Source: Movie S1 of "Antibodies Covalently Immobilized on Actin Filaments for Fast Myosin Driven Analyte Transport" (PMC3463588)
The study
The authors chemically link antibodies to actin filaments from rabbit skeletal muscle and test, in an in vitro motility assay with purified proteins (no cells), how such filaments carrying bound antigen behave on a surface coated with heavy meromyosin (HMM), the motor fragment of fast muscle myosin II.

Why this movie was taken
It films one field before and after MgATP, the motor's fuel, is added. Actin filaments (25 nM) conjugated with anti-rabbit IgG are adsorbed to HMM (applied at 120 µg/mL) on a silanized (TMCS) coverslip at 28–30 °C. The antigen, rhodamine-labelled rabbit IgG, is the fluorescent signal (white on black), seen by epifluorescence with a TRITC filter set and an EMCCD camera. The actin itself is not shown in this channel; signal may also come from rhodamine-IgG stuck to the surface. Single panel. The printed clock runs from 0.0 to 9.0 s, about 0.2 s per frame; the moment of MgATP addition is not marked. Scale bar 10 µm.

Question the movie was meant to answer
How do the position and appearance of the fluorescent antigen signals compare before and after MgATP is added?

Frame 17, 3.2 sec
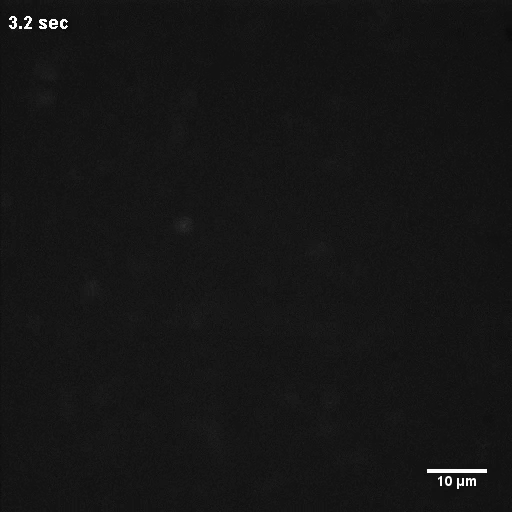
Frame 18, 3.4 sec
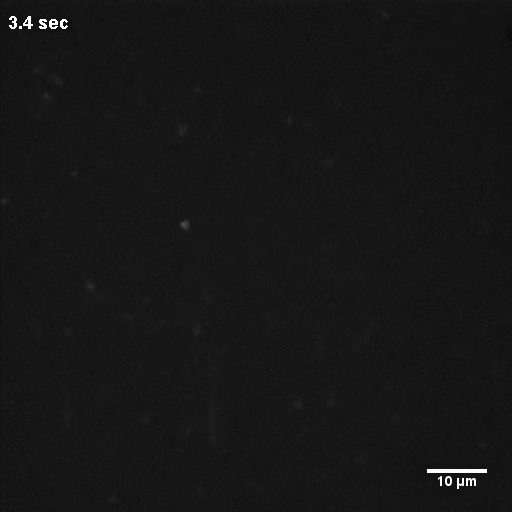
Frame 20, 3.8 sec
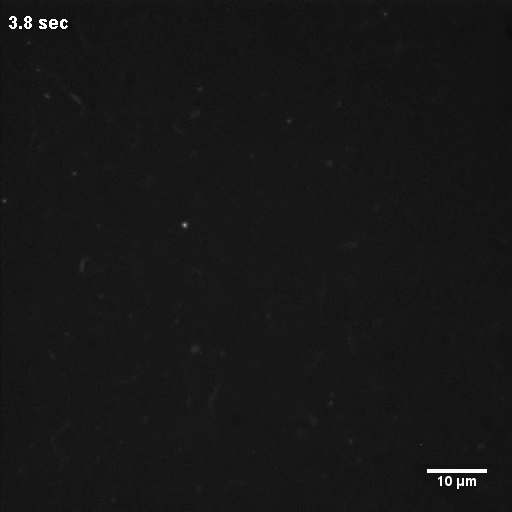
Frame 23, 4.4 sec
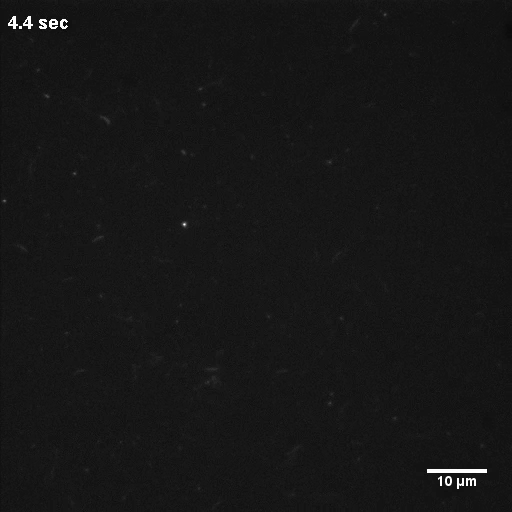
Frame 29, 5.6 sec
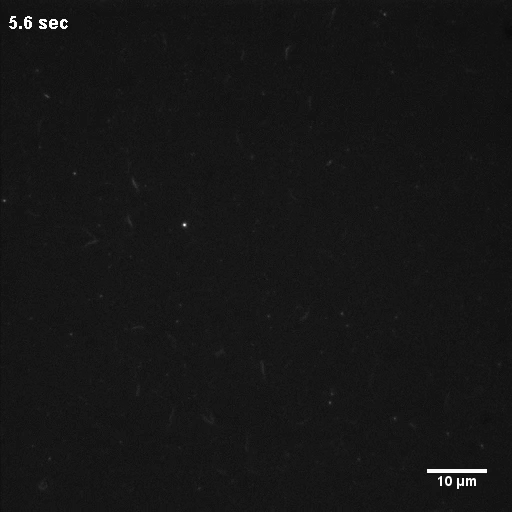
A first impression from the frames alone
Antigen pinned in rigor changes from fixed puncta to fast, independent streaks while staying attached. Seen: puncta and broken rows hold still at 0.0-1.0 s and are back in place at 2.4-2.6 s. After the second focus loss many sites are empty, and streaks move in unrelated directions at roughly 8-10 µm/s. Stalled antigen becomes compact again. Inference: MgATP released HMM from rigor, and the antibody link withstands pulling by many motors. Sliding this fast suggests the IgG cargo adds little load, but a modest slowing cannot be judged without unmodified actin. Motion spreads each punctum over many pixels, so dim moving antigen may fall below detection and exaggerate apparent loss.

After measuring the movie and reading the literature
Fuel turns pinned antigen dots into fast streaks
When ATP reaches the muscle motors, antigen dots that sat still on antibody-coated actin filaments are carried off at about 10 micrometres per second in unrelated directions and look like streaks, as the authors themselves report.

This film shows one ATP addition in one field. Short-exposure imaging, actin in the same frames and unmodified actin would be needed to settle blur, co-movement and load; none can be had from it.

Before the fuel arrives the antigen is pinned: 162 of 183 puncta picked in frames 1-3 are found again in frames 4-6, and the tracker finds no moving links. Rigor binding of HMM to actin predicts this, but nucleotide state is not seen.

Focus is lost twice, and the losses differ. In frames 12-14 the blurred starting pattern is back (correlation up to 0.85, control near zero). After the second loss it stays near 0.3 although stationary spots sharpen. The punctum named by the first reader has left its site by frame 17, so its motion began between 2.6 and 3.2 s.

What follows is gliding. Of 90 tracks 73 exceed 4 µm/s, with median 9.8 µm/s and uniform directions (p=0.94). Streaks point along their paths. Bulk flow and diffusion therefore fail. About a fifth of starting sites, 37-39 of 183, stay occupied, consistent with surface-stuck IgG.

The streak shape is less settled. With a 0.2 s exposure a spot should smear by about the 1.9 µm moved per frame; streaks measure 2.4 µm. One stall fits blur well, but across tracks length follows step only weakly (0.29), and 22 of 58 slow points were not shorter. Blur added to rows of antigen on a filament is likely. Simulated smearing supports the reader's warning that loss is exaggerated: single-frame detection falls from 96% to 20%.

One inference goes too far. The 26 longer tracks keep their signal (median 0.97), so antigen stays on during transport. But motors pull on actin, not on the antibody link, and a carried IgG feels only femtonewton drag by my estimate. The film does not test the link's strength.

Both other movies show independent streaks: S2 10.2 µm/s (74 tracks), S3 6.1 µm/s (20 tracks). Neither films ATP addition. In S2 the phalloidin channel reads faster (11.2-12.3 µm/s), but it selects different filaments.

The source paper already reports this. Fig. 4C is this movie; its legend gives the elongation, speed and winding paths. Tables 2-3 and Figs 5-6 supply unmodified control, motile fraction, load dependence and two-colour check. The same laboratory later extended it to other cargo. The finding is real and already reported.

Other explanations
1. Bulk flow: against - 73 directions uniform, p=0.94. <2%.
2. Defocus alone: against - pattern returns after the first focus loss (0.85), not after the second (about 0.3). <2%.
3. Diffusing IgG: against - 279 triplets against 8 control. <2% for streaks; detached fragments may explain part of the missing signal (paper).
4. Streaks are rows of spots on a filament, not blur: partly alive. Length 2.4 exceeds step 1.9 µm, within-track length-step correlation is only 0.29 and 22 of 58 slow points were not shorter. About 25% as main cause; a mixture is likely.
5. Bleaching: cannot move objects; long tracks keep 97% of signal.
6. Cargo slows filaments: not excluded. S2 TRITC 9.7-9.9 against 11.2-12.3 µm/s in the phalloidin channel; length, brightness selection and time are confounded.

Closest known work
PMC3463588 (source, opened): same data and same main conclusion, with the controls asked for; nothing new left except the measured smear, which is ordinary optics.
PMC3578877 (opened, passages): same laboratory; streptavidin, quantum dots, liposomes on actin; speed little affected, motile fraction falls; differs in cargo and linkage.
PMC3660291 (opened, passages): antibody-actin with antigen and magnetic particles, 5.9-6.4 µm/s; differs in capture step.
PMC3413815 (not opened; abstract opening in search): review of actomyosin cargo transport.

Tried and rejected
Blurred-reference correlation including clock, scale bar and mask edges was falsely high (0.88-0.98) in all frames; replaced by interior crop with control. My earlier 96-99% persistence was circular (sites picked from the frames tested); replaced by 162 of 183. Overlapping triplets suggested shared direction in S2 (0.23) and S3 (0.45); independent tracks do not. Nearest-bright-pixel tracking of the named punctum jumped between objects; only its start is used. Loose linking in the phalloidin channel gave 236 control links in 1572; strict linking gave 9 control against 452. The fall in background that the paper describes is not seen: mean grey 20.1-20.7 before (frames 1-6), 21.2-22.2 from frame 20; display scaling may hide it.

